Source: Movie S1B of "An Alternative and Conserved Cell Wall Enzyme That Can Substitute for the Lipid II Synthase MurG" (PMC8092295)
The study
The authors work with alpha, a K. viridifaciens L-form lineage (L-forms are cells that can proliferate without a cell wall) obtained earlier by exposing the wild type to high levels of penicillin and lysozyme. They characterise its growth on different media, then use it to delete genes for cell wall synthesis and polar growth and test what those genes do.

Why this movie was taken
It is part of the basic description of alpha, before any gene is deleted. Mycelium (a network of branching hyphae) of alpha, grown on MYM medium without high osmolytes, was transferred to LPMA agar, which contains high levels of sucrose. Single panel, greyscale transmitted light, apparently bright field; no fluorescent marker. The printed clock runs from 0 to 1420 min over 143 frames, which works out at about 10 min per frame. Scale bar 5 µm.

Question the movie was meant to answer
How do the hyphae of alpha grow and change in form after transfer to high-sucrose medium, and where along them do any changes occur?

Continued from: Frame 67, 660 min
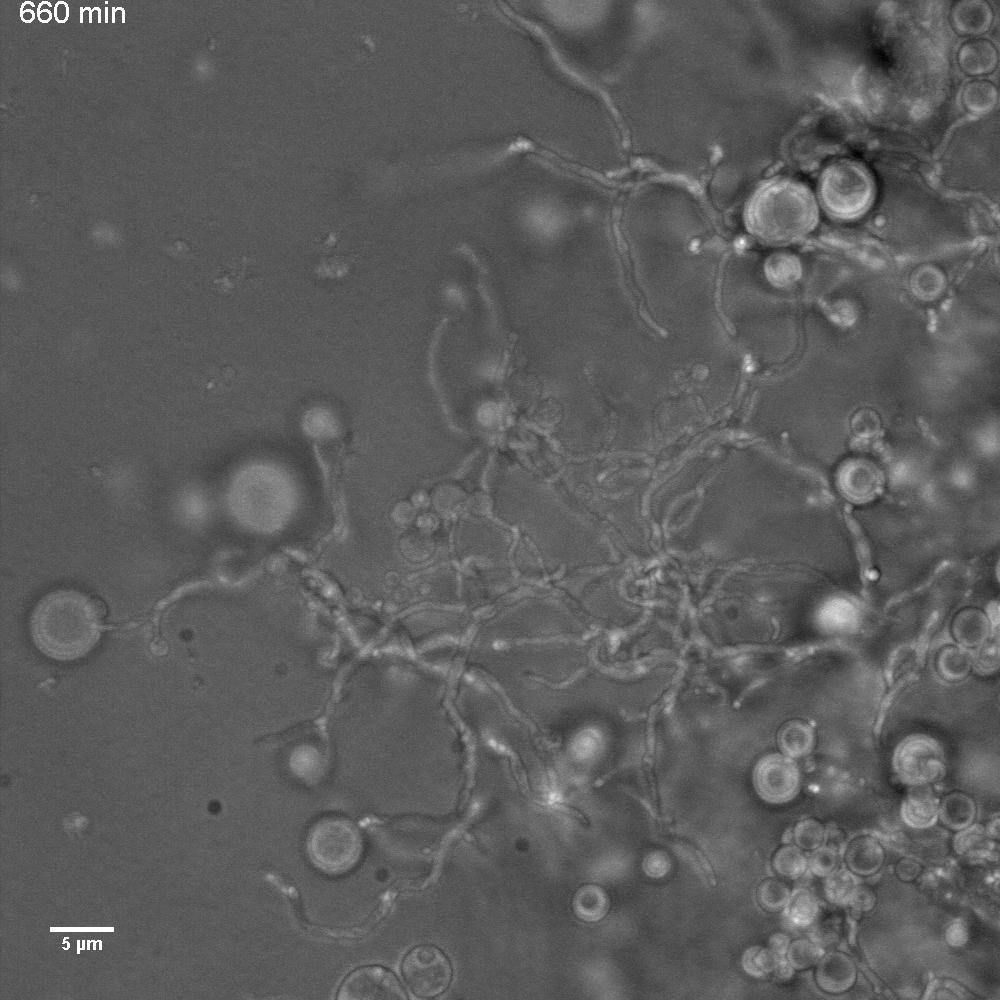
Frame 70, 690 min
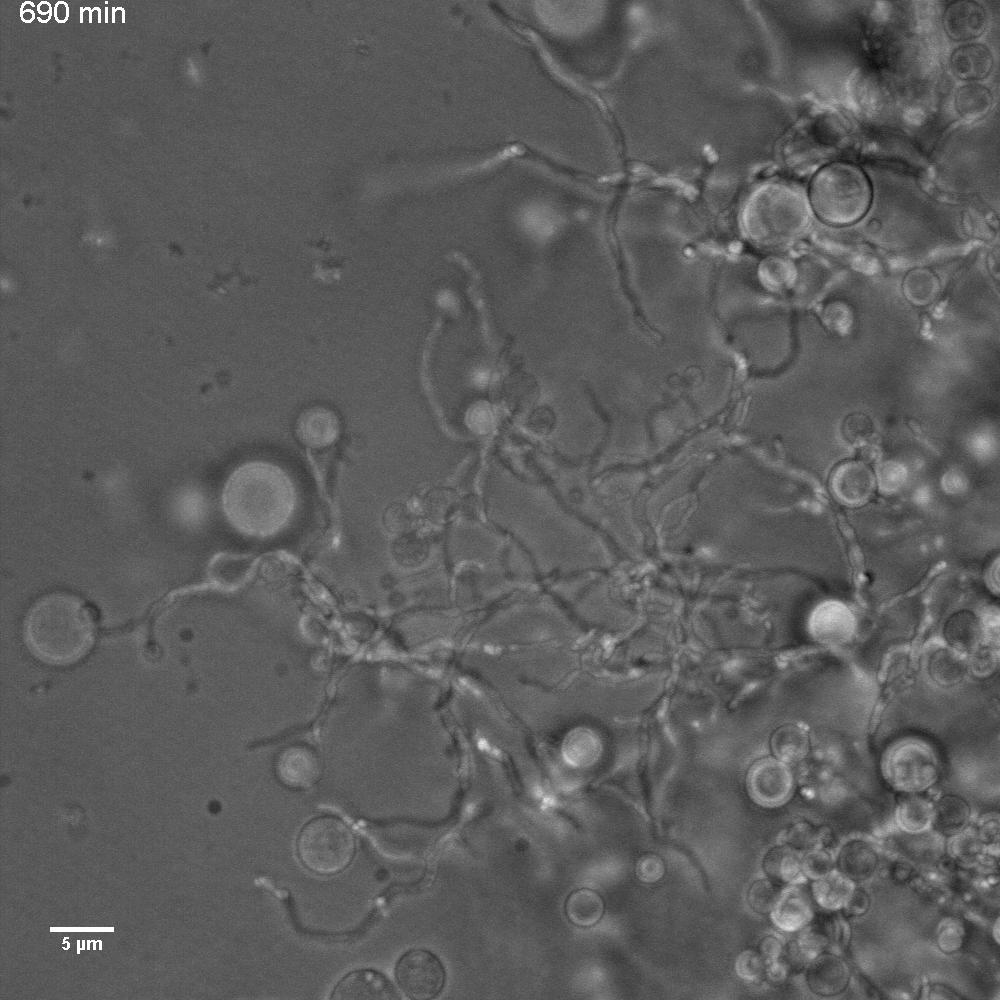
Alpha's system is mostly holding steady over these 30 minutes. A gradual focal shift accounts for most of the newly sharp spheres and hyphal loops, and I see no clear new extrusion or division.

The extruded bodies remain intact and in place. The far-left sphere is still about 5.6 µm wide and joined to its thin hypha. Its bulge now resolves as a small body of about 1.5 µm with its own outline, overlapping the rim. It has neither enlarged nor separated, which leans toward a vesicle lying inside or against the sphere rather than a growing bud. The round body released on the paired branches also stays at its hyphal end.

The upper leading hypha runs to the border of the view and its left-going side branch is blurred, so this half hour says little about polar growth at those tips.

The large sphere looks narrower, about 5.8 µm, but its dark outer rim keeps the diameter it had at 520 min. The cell has therefore not shrunk, and the earlier doubling in volume, which implied added membrane, still stands; its size has since been on a plateau.

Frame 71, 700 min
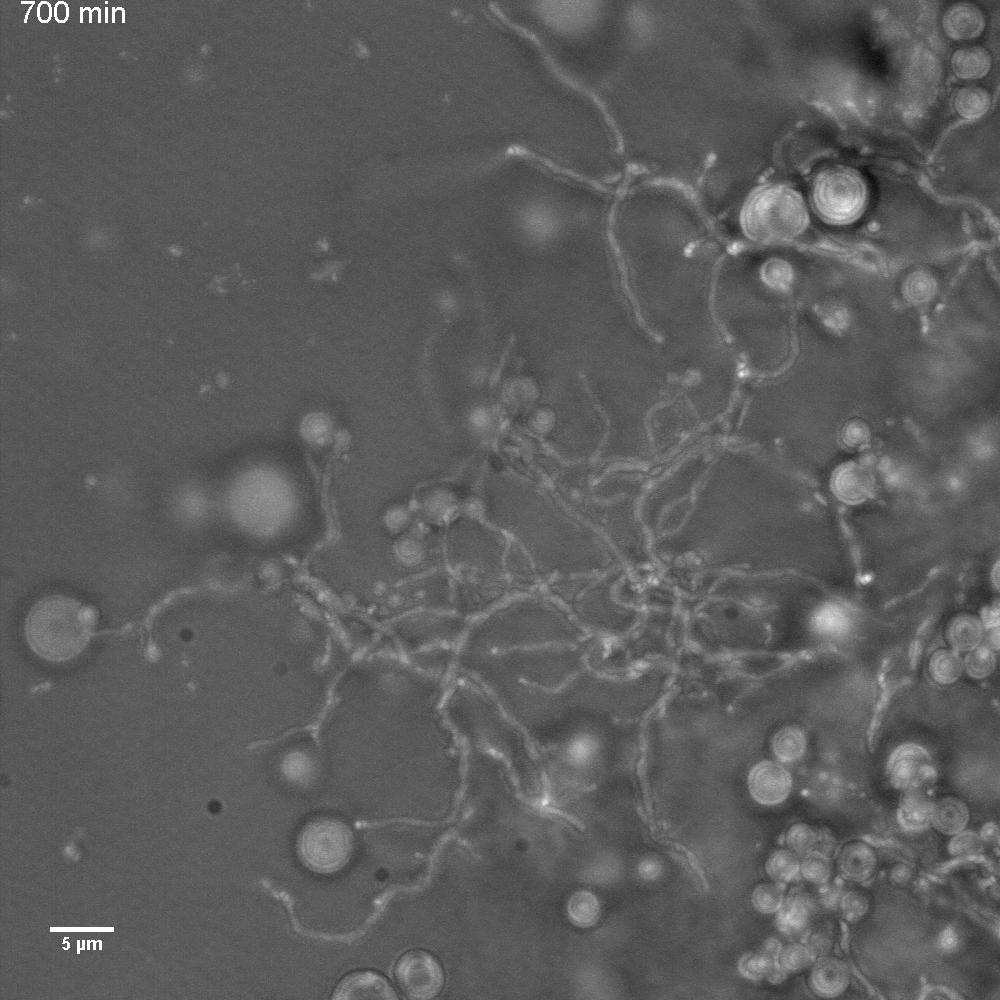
Alpha shows no clear growth, extrusion or division over these 10 minutes. A shift in focal plane reverses the contrast of hyphae and spheres alike, so their brightening does not report a change in their contents. The descending tips end where they did, though only about 0.2-0.3 µm of extension was expected even at the earlier rate; the upper leading hypha still runs to the border of the view and cannot be judged.

The far-left sphere keeps its hyphal junction and its width, about 5.3-5.7 µm, so it is still osmotically stable. Its 1.5 µm rim body turns from dark to bright, as nearby small spheres do. It therefore probably holds dense cytoplasm, which makes the internal vesicle I favoured at 690 min less likely, at least if filled with medium; a small cell against the rim or a stalled bud fits better.

A body of about 1 µm now shows at the second paired branch's end. It could be a new small extrusion, but focus alone could reveal it.

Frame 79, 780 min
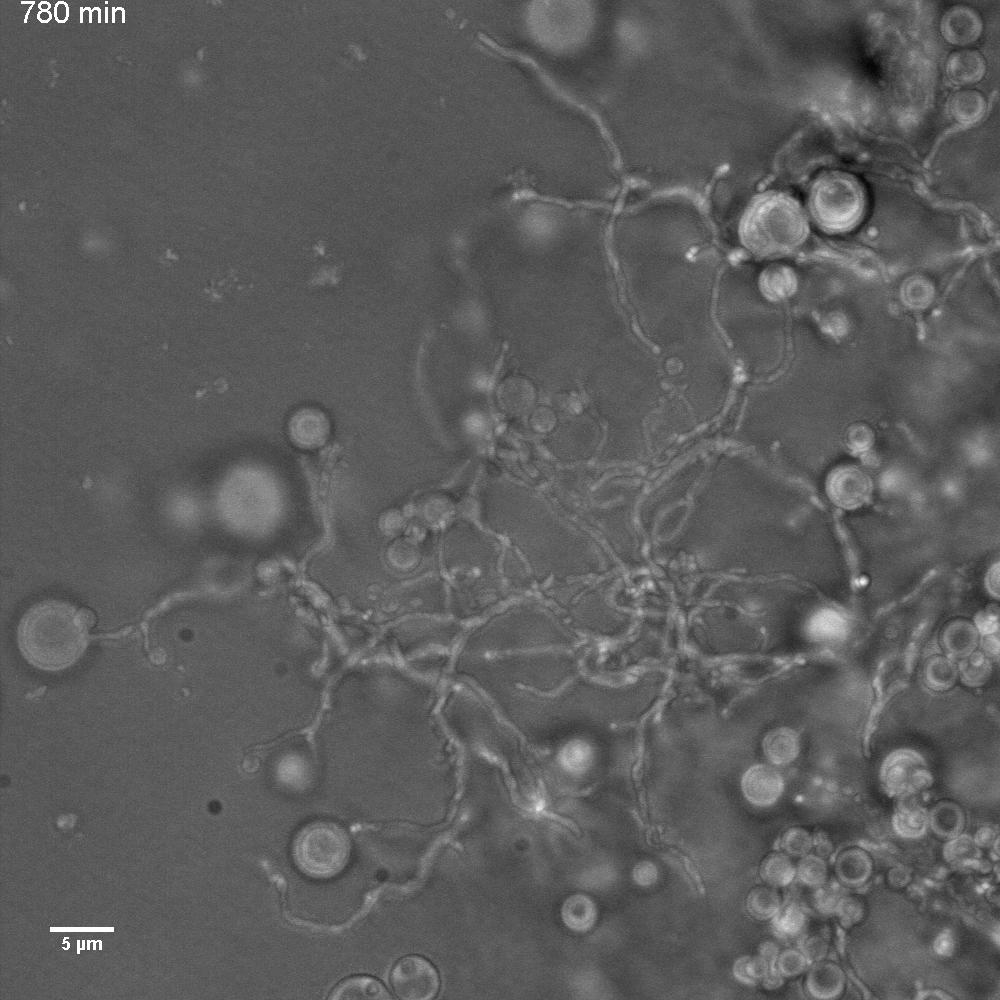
Alpha's mycelium keeps converting hyphae into spheres, now on a smaller scale, with three sites giving way one after another within about 50 min. The upper-left side branch swings 2–3 µm at 710–720 min, and by 730 min several bodies under 1 µm across have emerged at its bend, well behind the branch tip; bending strain may have helped that wall to fail. The lower-left fork's bare arm then ends in a sphere about 1.3 µm wide at 740 min. A thin inner hypha near the upper-left knot stays a straight tube until about 750 min, and by 770 min its end is replaced by a small cluster of round bodies. The fork's sphere equals only about 1.5 µm of a 1 µm hypha, so the tip's own cytoplasm could supply it without flow from farther back. Probably the wall gives way locally at each site.

Polar growth looks nearly stopped at the sharp ends: the upper leading hypha and the two descending ones have not lengthened measurably.

The far-left sphere stays joined, at about 5.5 µm. The 1 µm body on the second paired branch is no longer distinct, so that extrusion remains unconfirmed.

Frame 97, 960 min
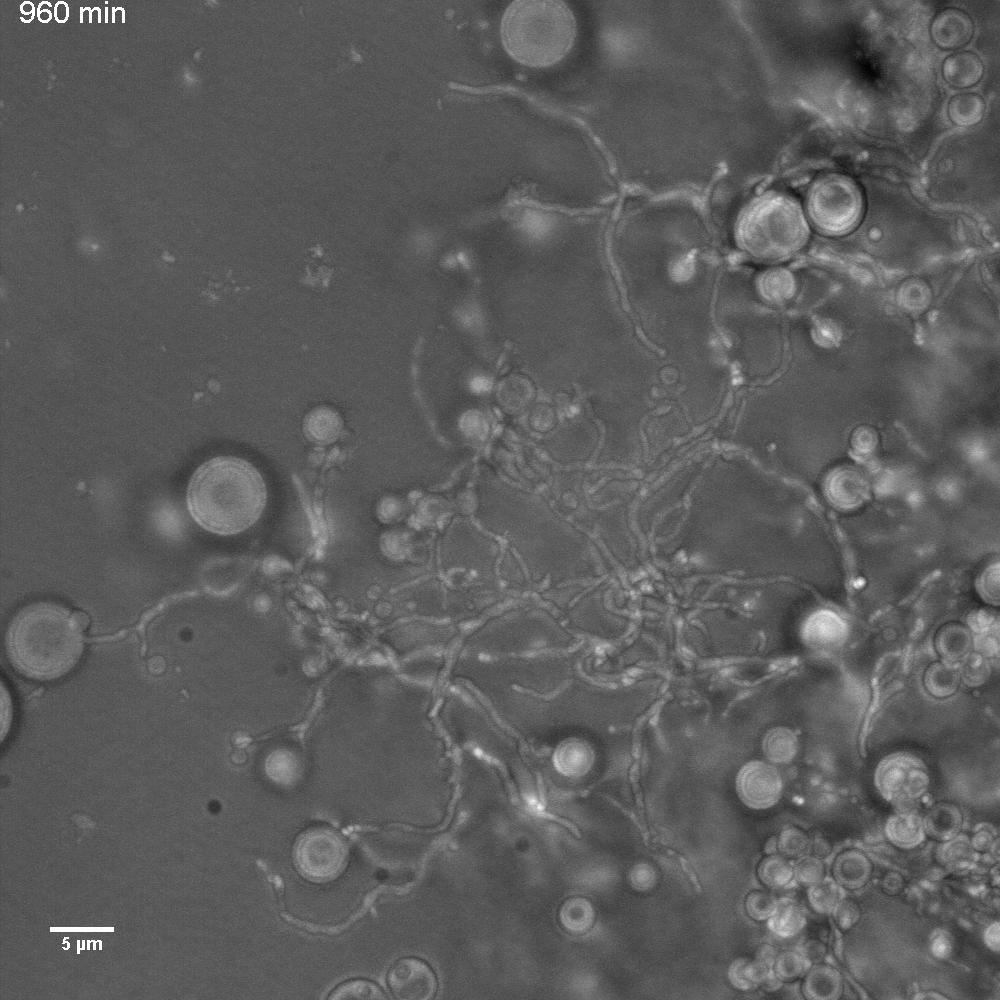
Alpha's remaining hyphal ends keep converting into spheres, while tip extension has essentially stopped. The second descending hypha is a bare tube at 780 min, but by 790–800 min blurred round bodies surround its end. The small knob on a short branch below the upper-left side branch releases a sphere of about 2.3 µm within one 10-minute step, between 870 and 880 min, and it then hardly changes. That volume equals roughly 8 µm of a 1 µm hypha, so cytoplasm probably flowed in from behind. The lower-left fork gains a second small body at its tip between 910 and 920 min, suggesting that a breached end can release repeatedly. A body of about 2 µm appears beside the left-side loops between 940 and 950 min, away from any visible free end, so extrusion may not be confined to tips, although a drifting cell is possible.

The far-left sphere widens only slightly, from about 5.6 to 6.0 µm by 890 min, and stays joined to its hypha. Focus may account for part of this. Its rim body persists without separating, and no sphere clearly divides.

The upper leading hypha swings sideways between 810 and 840 min without clear lengthening. It therefore keeps its tubular shape even though polar growth has stalled.

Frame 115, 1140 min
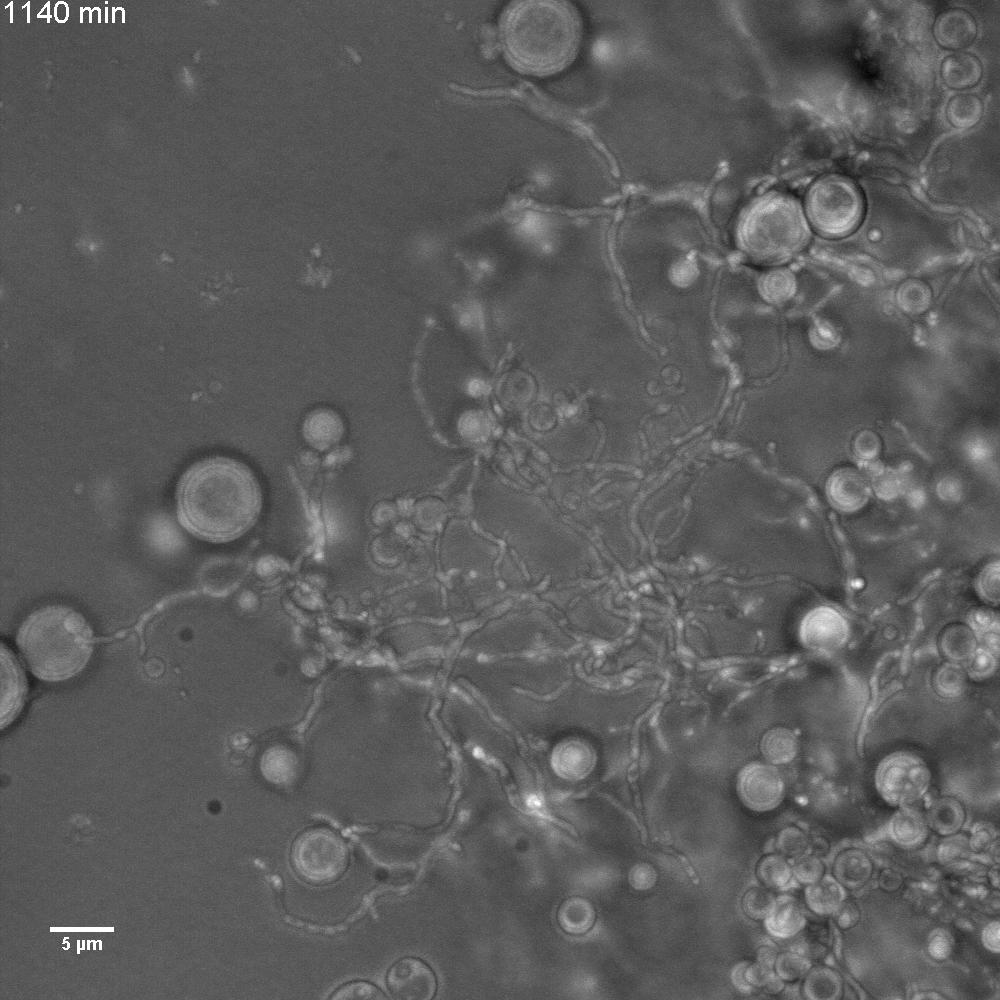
Alpha's mycelium is still converting an occasional end into spheres, while its other tubes stay stalled. The curved hypha beside the upper-left knot keeps a bare tip until 1100 min; at 1110 min the tube is shorter and a round body of roughly 1 µm sits at its end. That volume equals less than 1 µm of hypha, so local failure of the tip wall could supply it.

The large free sphere and the sphere above the upper leading hypha look about 0.5 µm wider, with small bodies now visible against the second. Their dark outer rims stay constant or narrow slightly, however, so a slow focal change explains this better than new membrane. The plateau I described at 520 min therefore holds.

The far-left sphere stays near 6 µm. A neighbouring sphere reaches it between about 990 and 1050 min, and it shifts nearly 1 µm toward its hypha without bursting. Its rim body now overlaps its face rather than protruding, so the sphere probably rolled; this fits a small attached cell or stalled bud, but does not show division.

More round bodies appear beside the paired spheres on the right, perhaps by proliferation, extrusion or focus. The descending tips and the upper leading tip do not advance.

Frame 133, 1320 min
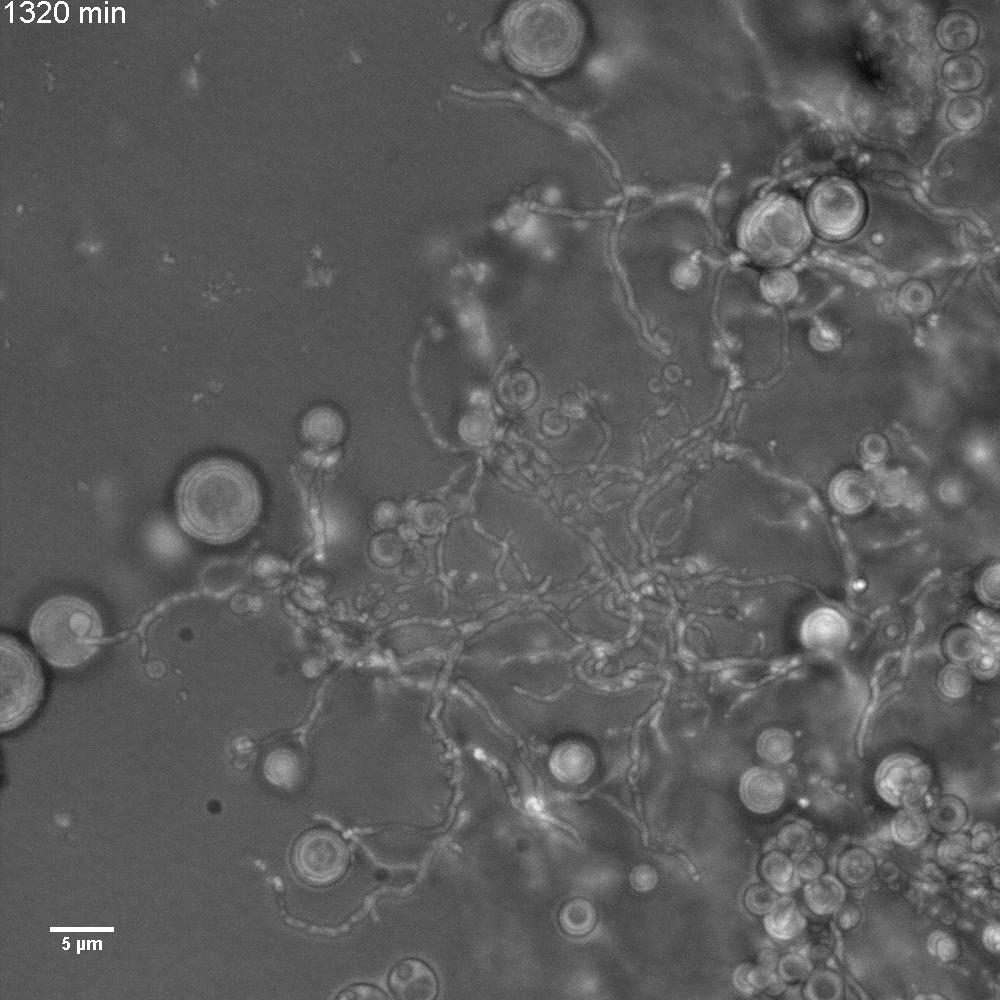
Alpha's system has largely settled: tubes no longer lengthen, and the big spheres hold their size. The upper leading tip and the descending tips end where they did, and the large free sphere and the one above the upper leading hypha stay at about 6.6–6.7 µm, perhaps because nutrients or membrane supply are limiting.

Extrusion continues only on a small scale. Just behind the first descending tip, a body of about 2 µm resolves beside the hypha between about 1150 and 1200 min while the tip stays tubular, so the side wall may have yielded there, though a cell settling into focus is possible. The curved hypha's end shows a second small body by about 1250 min. Small bodies near the left-side knot also become more distinct.

The clearest other change is mechanical. The neighbouring sphere extends farther into view and appears to push the far-left sphere about 1.2 µm over its own hypha, gradually. That sphere stays intact at 5.6–6 µm, as expected of a deformable, osmotically balanced cell. The hyphal end now overlaps its face, so the junction probably lies above or below the rim. The 1.5 µm body moves less than the sphere and stays beside the hyphal end, so it may be attached to the hypha, weakening the stalled-bud reading. No sphere clearly divides.

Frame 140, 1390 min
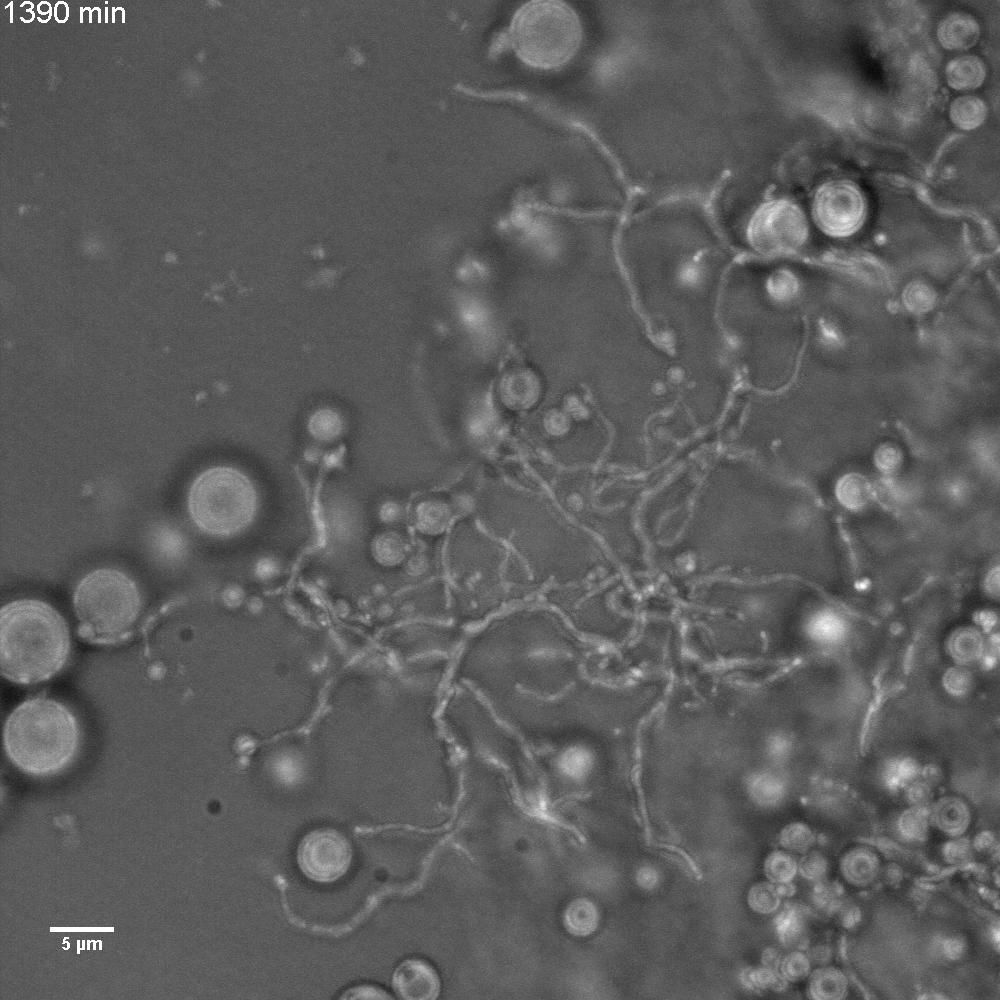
Alpha's released spheres are being rearranged by force rather than by visible division. After an hour of little movement, a second sphere about 6 µm wide comes in beside the neighbouring sphere between 1380 and 1390 min, advancing at least 4–5 µm. Together they shove the far-left sphere about 3 µm toward the mycelium. The newcomer's edge was already at the border of the view, so it was not born here. Probably crowding cells outside the view supplied the push, or a stuck contact slipped.

All three cells stay round and intact, so sucrose still balances them osmotically. The hypha barely moves, and its end now lies at the opposite side of the displaced sphere, with the 1.5 µm body beside it. That body therefore probably belongs to the hypha. The sphere must have pivoted on a flexible junction or come loose, so my repeated claim that it stays joined is no longer secure.

Sharp tips do not advance, and other apparent size changes follow focus.

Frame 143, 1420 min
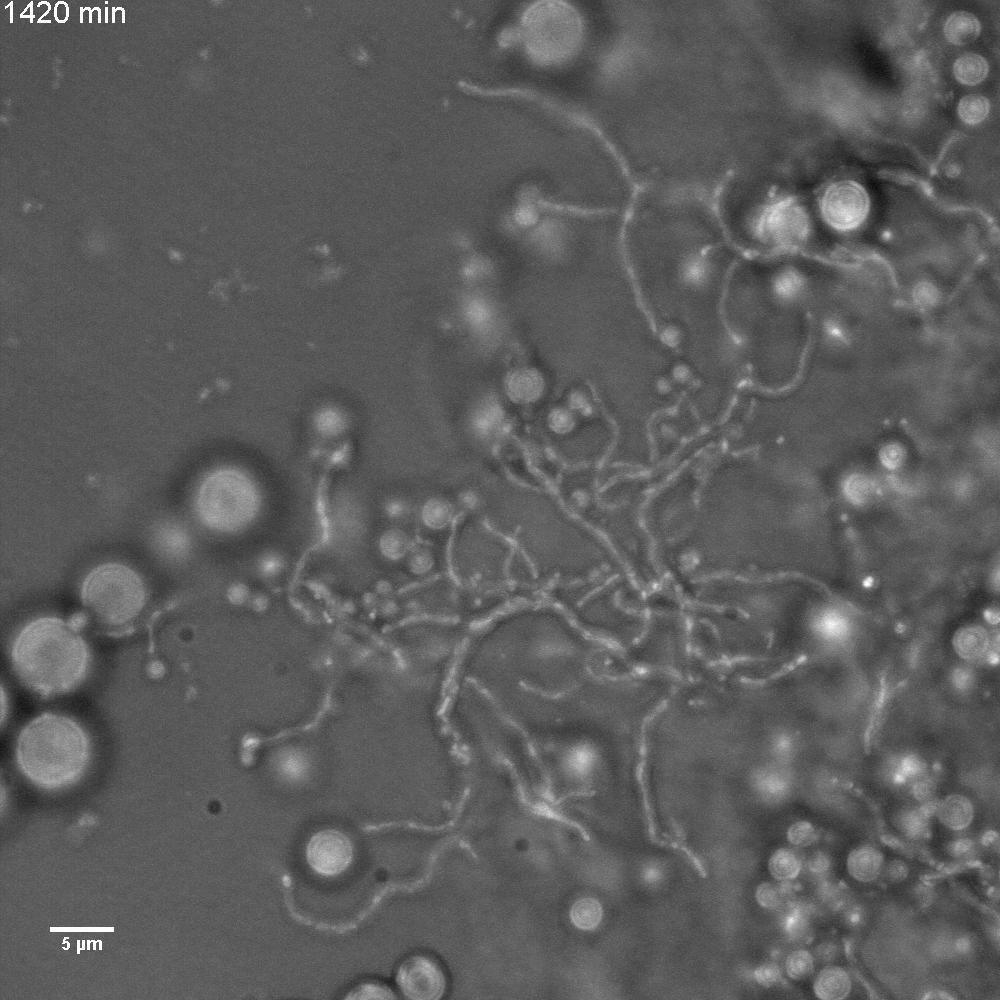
Alpha's released spheres are settling after the shove, while the mycelium no longer visibly grows. In the first 10 minutes the two spheres beside the far-left one advance together about 1.5 µm farther into view, keeping the same spacing, then nearly stop. Edges of more round cells appear at the border behind them, which supports crowding from outside the view as the driving force. All stay round, so no membrane has visibly ruptured.

The 1.5 µm body shifts about 1 µm and now sits between two spheres, away from the visible hyphal end. It may therefore be a separate small cell, weakening my 1390 min claim that it belongs to the hypha. Round bodies of about 2 µm sharpen at a descending tip and at the upper-left side branch's end; a focal shift brings out cells that had already appeared at these sites, so they are not new releases.

Over nearly 24 hours, conversion to spheres showed mainly at free ends, but also at a left-side loop and at the bend of a side branch. Most older segments nevertheless stayed tubular, probably because their mature wall resists turgor. No sphere clearly divided.

